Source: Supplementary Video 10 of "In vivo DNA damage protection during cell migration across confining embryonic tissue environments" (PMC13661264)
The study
The authors use live zebrafish embryos to ask how neural crest cells, a migrating embryonic stem-cell population, and their nuclei cope with moving through tissue spaces of different widths along the body.

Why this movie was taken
It is part of a set testing whether the nuclear envelope stays closed or opens during migration. It films migratory neural crest cells in the mid-trunk of a live embryo. Green is zebrafish cGASa fused to EGFP, expressed only in neural crest through sox10-driven Gal4 and UAS. cGAS is a cytoplasmic DNA-binding protein that can bind chromatin exposed to the cytoplasm. Magenta is H2B-mCherry, marking neural crest chromatin and so the nucleus. No drug or laser treatment is stated for this movie. Single panel, maximum projection of a confocal stack, opening with a title card. Clock in hh:mm, last reading 01:21; the exact frame interval is not stated (the methods give 1 to 3 min). Scale bar 10 µm. Orientation is not stated.

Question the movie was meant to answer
Where is cGAS-GFP relative to the nucleus as a trunk neural crest cell migrates, and does its distribution change with nuclear shape?

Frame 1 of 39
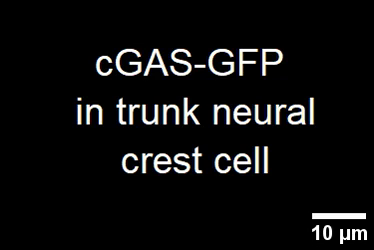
Trunk neural crest cells leave the dorsal neural tube and migrate ventrally through narrow spaces, in zebrafish mainly between the somite and the neural tube and notochord, or later beneath the skin. The nucleus is the largest and stiffest thing each cell must carry, so actomyosin pulling or pushing it through a tight gap deforms the chromatin, lamina and envelope together. In cultured cancer and immune cells, strong confinement can rupture the envelope, letting nuclear and cytoplasmic proteins mix until ESCRT-III and other repair factors reseal it.

The two reporters test whether this happens in the embryo. H2B-mCherry marks chromatin and so reports nuclear shape. cGAS-EGFP should stay in the cytoplasm while the envelope is closed; if a hole exposes chromatin, it should bind there and form a bright focus or cap on the H2B signal, often outlasting the opening itself. Mitosis also exposes chromatin when the envelope disassembles, and some cGAS can be nuclear in other cells, so a signal on chromatin must be read against the cell's division state. In a maximum projection, cytoplasm above or below the nucleus can also appear to overlap it.

This opening frame is only the title card, naming cGAS-GFP in a trunk neural crest cell, so the starting state of cell and envelope is not yet visible.

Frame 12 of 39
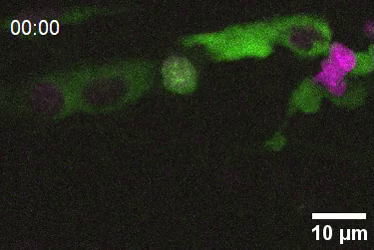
The envelope is acting as a closed barrier in most of these neural crest cells at 00:00. cGAS-GFP fills the cytoplasm of the elongated cell and its dimmer neighbours, leaving dark ovals where weak H2B-mCherry marks the nuclei. Open envelopes should have let cGAS coat that chromatin, so migration with elongated cells and oval nuclei does not by itself mean leakage.

One rounded body between them differs: cGAS and H2B overlap throughout it, with no clear cytoplasmic rim. At about 6 µm across it is nucleus-sized, so it may be a nucleus whose cGAS entered earlier, through a rupture or at a recent mitosis. Leakage is not the only route to nuclear cGAS, since in cultured human cells most endogenous cGAS is chromatin-tethered in all phases of the cell cycle (PMC6927687). A small rounded or dying cell, with cytoplasm projected over chromatin, is also possible; one time point cannot decide.

The intensely H2B-positive, lobed cluster beside the elongated cell shows little cGAS. It could be a deformed nucleus, several overlapping nuclei or condensed, dying chromatin.

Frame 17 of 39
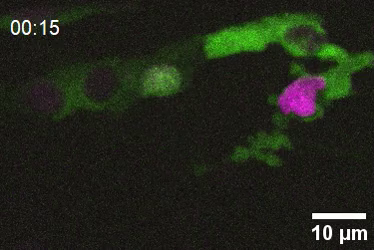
A neural crest cell carries a very pliable nucleus toward its advancing process, and the envelope seems to hold. Its strongly H2B-positive chromatin becomes a dumbbell with a narrow waist by 00:03. The smaller lobe, on the process side, then enlarges until the lobes are nearly equal at 00:12, and by 00:15 most chromatin lies ahead of a short tail. This fits a nucleus squeezing through a gap or around an obstacle, possibly driven by actomyosin, although neither the gap nor the force is labelled here. Meanwhile the process spreads, branches and extends about 13 µm ahead. One deforming nucleus in a living cell now looks likelier than my earlier alternatives of several nuclei or dying chromatin.

Throughout, cGAS stays in the surrounding cytoplasm and forms no focus or cap on this chromatin, so severe bending produces no detectable rupture here.

The rounded cGAS- and H2B-positive body persists without fragmenting, and faint cytoplasm now extends beside it, favouring a nucleus with retained cGAS. Its origin remains unseen.

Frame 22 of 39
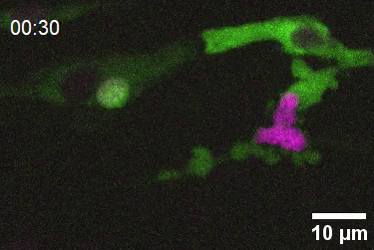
The migrating neural crest cell appears to squeeze its nucleus through a second tight spot, again with no sign of an open envelope. From 00:18 the chromatin sends lobes toward the branched leading process, and by 00:24 one has become a thin finger. At 00:27 a narrow neck joins front and rear lobes, and at 00:30 most chromatin has spread sideways beyond the neck into a T. The leading process lengthens by about 7 µm meanwhile, consistent with traction in front. The cytoplasm just behind joins the end of the elongated cell and is clearly brighter than this cell's own leading process, so some of it may be the elongated cell's process rather than this cell's rear; rear contraction cannot be judged from it. cGAS forms no focus on this chromatin; its slight overlap with the last lobe is probably that bright cytoplasm in projection. A brief rupture between 3-minute frames could still be missed.

The cGAS-positive body travels roughly 9 µm along the dim cells, in the same general direction as the deforming nucleus. It pinches at 00:18 and rounds up again without dividing. That supports a living, deformable nucleus retaining cGAS that entered earlier; the pinch did not cause the entry.

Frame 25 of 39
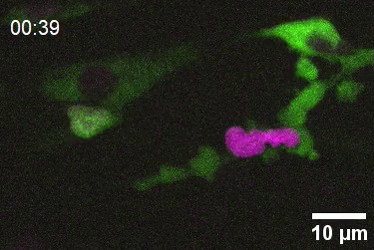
The neural crest cell's nucleus leaves the apparent second tight spot and turns toward the leading process, with its envelope apparently still closed. The rear arm of the T draws in by 00:33, the chromatin straightens along the new path by 00:36, and by 00:39 a large front lobe leads a thin, waisted tail. This again suggests chromatin passing from a narrow space into a wider one ahead. The leading process advances about 4 µm, so front traction remains plausible. The slight cGAS overlap on the rear lobe at 00:30 vanishes as that lobe withdraws; bound cGAS would probably have persisted, which supports projection.

The bright elongated cell now starts to move too. Its far end retracts about 12 µm, and by 00:39 its cGAS-free nucleus is stretching toward the opposite end, where the bright cytoplasm behind the first cell joins it.

The cGAS-positive nucleus moves away from the dim cell's nucleus and becomes bilobed, then wedge-shaped, keeping cGAS throughout. Its neighbour's nucleus stays cGAS-free. Chromatin-bound cGAS would explain this retention, but not when it entered.

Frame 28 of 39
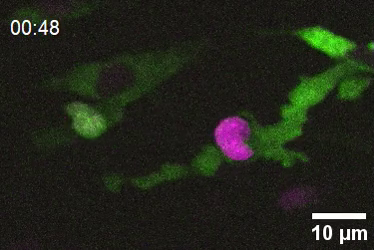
The neural crest cell's nucleus recovers a compact shape, as if clear of the tight spot. Its rear tail withdraws about 8 µm while its front edge advances only about 2 µm, so chromatin roughly 14 µm long at 00:39 becomes an 8 µm bean by 00:48. More than half of this happens within 3 minutes, leaving two short rear spikes at 00:42 that smooth into a crescent by 00:45. Elastic recoil of lamina and chromatin, or local actomyosin squeezing, could do this. The leading process gains about 5 µm. cGAS surrounds the nucleus and lies at its rear notch but does not coat the chromatin, so no rupture is detectable through stretching or recovery.

The bright elongated cell meanwhile retracts its far end to a thin thread and gathers its cytoplasm into a compact wedge. Its cGAS-free nucleus moves several micrometres to the bend where its body meets the bright arm behind the first cell. This cell is therefore probably turning to follow, and the arm is probably its process.

The cGAS-positive nucleus becomes pear-shaped and keeps its signal, still with no clue to its entry.

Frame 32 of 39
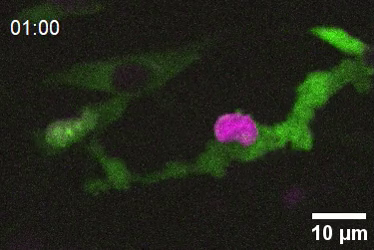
The neural crest cell's nucleus pauses while its leading process explores. The nucleus shifts only about 2 µm, mostly sideways, and its notch swings from the rear side to the side facing the cytoplasm, becoming shallower by 01:00. That suggests the nucleus is still relaxing or being indented by the crowded cell body. Meanwhile the leading process fills out and forks by 01:00, one branch reaching toward the cGAS-positive nucleus. At 00:54 the cytoplasm beside the nucleus meets the brighter arm behind it at a sharp step in cGAS level, which supports two cells in contact, the elongated one following. Its nucleus stays cGAS-free at the bend while its old rear keeps shrinking. The faint cGAS overlap on the first cell's rear lobe at 01:00 is probably projection, but needs later frames to exclude leakage.

The cGAS-positive nucleus now squeezes forward, apparently through a constriction of its own. A small front lobe appears at 00:54 and outgrows the rear lobe by 00:57, and by 01:00 most chromatin lies in front with a tapering tail, about 4 µm ahead. Dim cytoplasm trails behind it, strengthening the case for a living migratory cell. It holds its cGAS throughout, so this squeeze cannot explain the original entry.

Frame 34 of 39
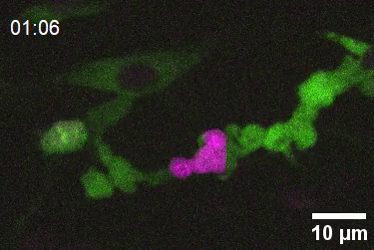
The neural crest cell's nucleus ends its pause and squeezes toward the leading process through two successive shapes, with no lasting sign of rupture. By 01:03 the bean has become a dumbbell, its larger lobe in front and a round 4 µm lobe behind a narrow neck. By 01:06 the rear lobe has drawn in, and a new small front lobe enters the thin base of the process, with the bulk still behind. The chromatin's front edge advances about 10 µm in 6 minutes, so the nucleus is probably being driven rather than just relaxing.

cGAS forms a crescent over the rear lobe's outer edge at 01:03, but no focus or cap remains at 01:06. That favours overlying cytoplasm, although a very brief leak cannot be excluded.

The cytoplasm behind becomes beaded and the process tip rounds up, possibly through actomyosin contraction and blebbing.

The cGAS-positive nucleus pulls in its tail and becomes oval, its front barely moving. Its brighter cGAS spots persist, as chromatin binding would predict.

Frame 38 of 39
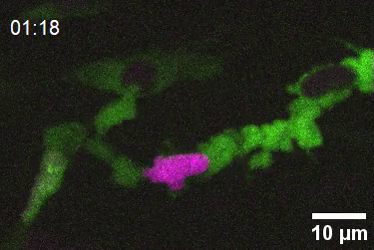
The neural crest cell completes its squeeze by shifting chromatin from the rear lobe to the front one. The hooked rear straightens by 01:12, the front lobe dominates by 01:15, and by 01:18 it carries short protrusions while the nucleus has advanced about 5 µm. cGAS overlaps the rear edge slightly at 01:12, where bright cytoplasm abuts it, but this fades by 01:18 and no cap forms on the chromatin. Ahead, the rounded branch shrinks while another thin branch remains, suggesting the cell is selecting one path.

The elongated cell now follows around the bend. Its faintly H2B-positive, cGAS-free oval nucleus, held at the bend until 01:06, enters the bright arm and moves about 11 µm along it, stopping roughly 22 µm behind the first nucleus. The last of its old rear thins away. Much of the beaded, blebbing cytoplasm between the two nuclei is therefore probably this follower's front. Other trunk neural crest cells are known to migrate in chains behind a leader, in contact with it (PMC4893160).

The cGAS-positive nucleus turns and stretches into a narrow spindle, leaving visibly dimmer cytoplasm behind. That separation argues against projection alone and strengthens the case for cGAS bound inside a living, migrating cell's nucleus; its entry remains unseen.

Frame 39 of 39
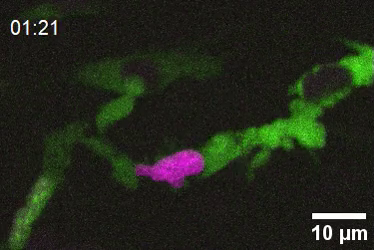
The neural crest cell appears to be starting another squeeze as the movie ends. One of the short protrusions on its nucleus lengthens into a chromatin finger about 3 µm long, pointing into the leading process, while the bulk rounds up behind it and the rear edge advances slightly less than 1 µm. Either a narrow passage or local pulling on the nuclear front could produce this. cGAS stays in the cytoplasm ahead and behind, with no focus on finger or bulk, so repeated deformation over 81 minutes leaves no lasting sign of rupture. Brief leaks between frames remain possible.

The cGAS-positive nucleus advances about 5 µm as a narrow spindle and reaches the edge of the field, keeping its signal while dimmer cytoplasm stretches behind. Nuclear cGAS is therefore compatible with continued migration. Because it was present from the start, the movie cannot distinguish earlier rupture from entry at mitosis, and cGAS distribution does not visibly follow nuclear shape in either cell.

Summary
Trunk neural crest cells migrate by extending a process and bringing a very pliable nucleus after it, probably using actomyosin, while the envelope normally keeps cGAS in the cytoplasm. From 00:00 to 00:15, the strongly H2B-positive nucleus of one cell passed through a dumbbell shape as most of its chromatin moved forward. It formed a finger and then a T by 00:30, stretched to about 14 µm at 00:39 and recovered a compact bean by 00:48. After a pause near 01:00, it squeezed forward through new lobes from 01:03 to 01:18 and ended with a chromatin finger in its leading process at 01:21. cGAS formed no lasting focus or cap on this chromatin. The bright elongated cell beside it retracted its far end from about 00:33, moved its cGAS-free nucleus to a bend and, from 01:09, brought it down the same path as a follower. A third cell's nucleus contained cGAS from 00:00. It squeezed forward through lobed shapes at 00:54–01:00 and reached the field edge as a spindle, keeping its signal.

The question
The movie answers this partly. In most cells cGAS surrounds the nucleus and is excluded from chromatin, and the strongly H2B-positive nucleus stays cGAS-free through its bends, stretch and recovery (frames 17, 28, 34, 39). One migrating cell instead carries cGAS throughout its nucleus, at a nearly constant level whether rounded, pinched or spindle-shaped. Nuclear shape therefore does not visibly change cGAS distribution in either cell. Transient overlaps at 00:30, 01:00, 01:03 and 01:12 look like projected cytoplasm. The clearest, at 01:03, is no brighter than the cytoplasm next to it and is gone 3 minutes later. The movie cannot exclude brief leaks between 3-minute frames, or show whether cGAS entered the third nucleus by rupture, at mitosis or without any leak. Only a few cells were filmed, the surrounding tissue is unlabelled so tight spots are inferred from nuclear shape, and neighbouring cytoplasm partly hides which cGAS belongs to which cell.

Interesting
1. Nuclear cGAS did not stop this cell's migration. The positive nucleus keeps moving and deforming, and has brighter internal spots at 01:06. This could mean cGAS is tethered to chromatin after an earlier opening; in cultured human cells, though, endogenous cGAS is mostly nuclear and tethered in every phase of the cell cycle (PMC6927687). I am confident of the location but not the origin. Tracking cells from before their last division, with an NLS reporter and photobleaching of nuclear cGAS, would test it.

2. The strongly H2B-positive nucleus forms lobes and fingers, while weakly positive neighbours mostly stay oval, even the follower's nucleus on the same path, apart from a brief stretch near 00:39–00:45. Tighter surroundings, softer lamina or high H2B expression could explain this; I have low confidence in choosing among them. Labelling surrounding tissue, measuring lamin and varying H2B dose would separate them.

3. The elongated cell reverses course to follow the deforming one, with its bright arm reaching the leader well before its nucleus moves. The leader's process also approaches the cytoplasm trailing the cGAS-positive cell (01:06–01:21). This fits the leader–follower chains that need cell contact in zebrafish trunk (PMC4893160), but a shared gap could also guide them. Contact is uncertain in projection. Single-plane imaging with differently labelled membranes, then ablating the cell in front, would test it.

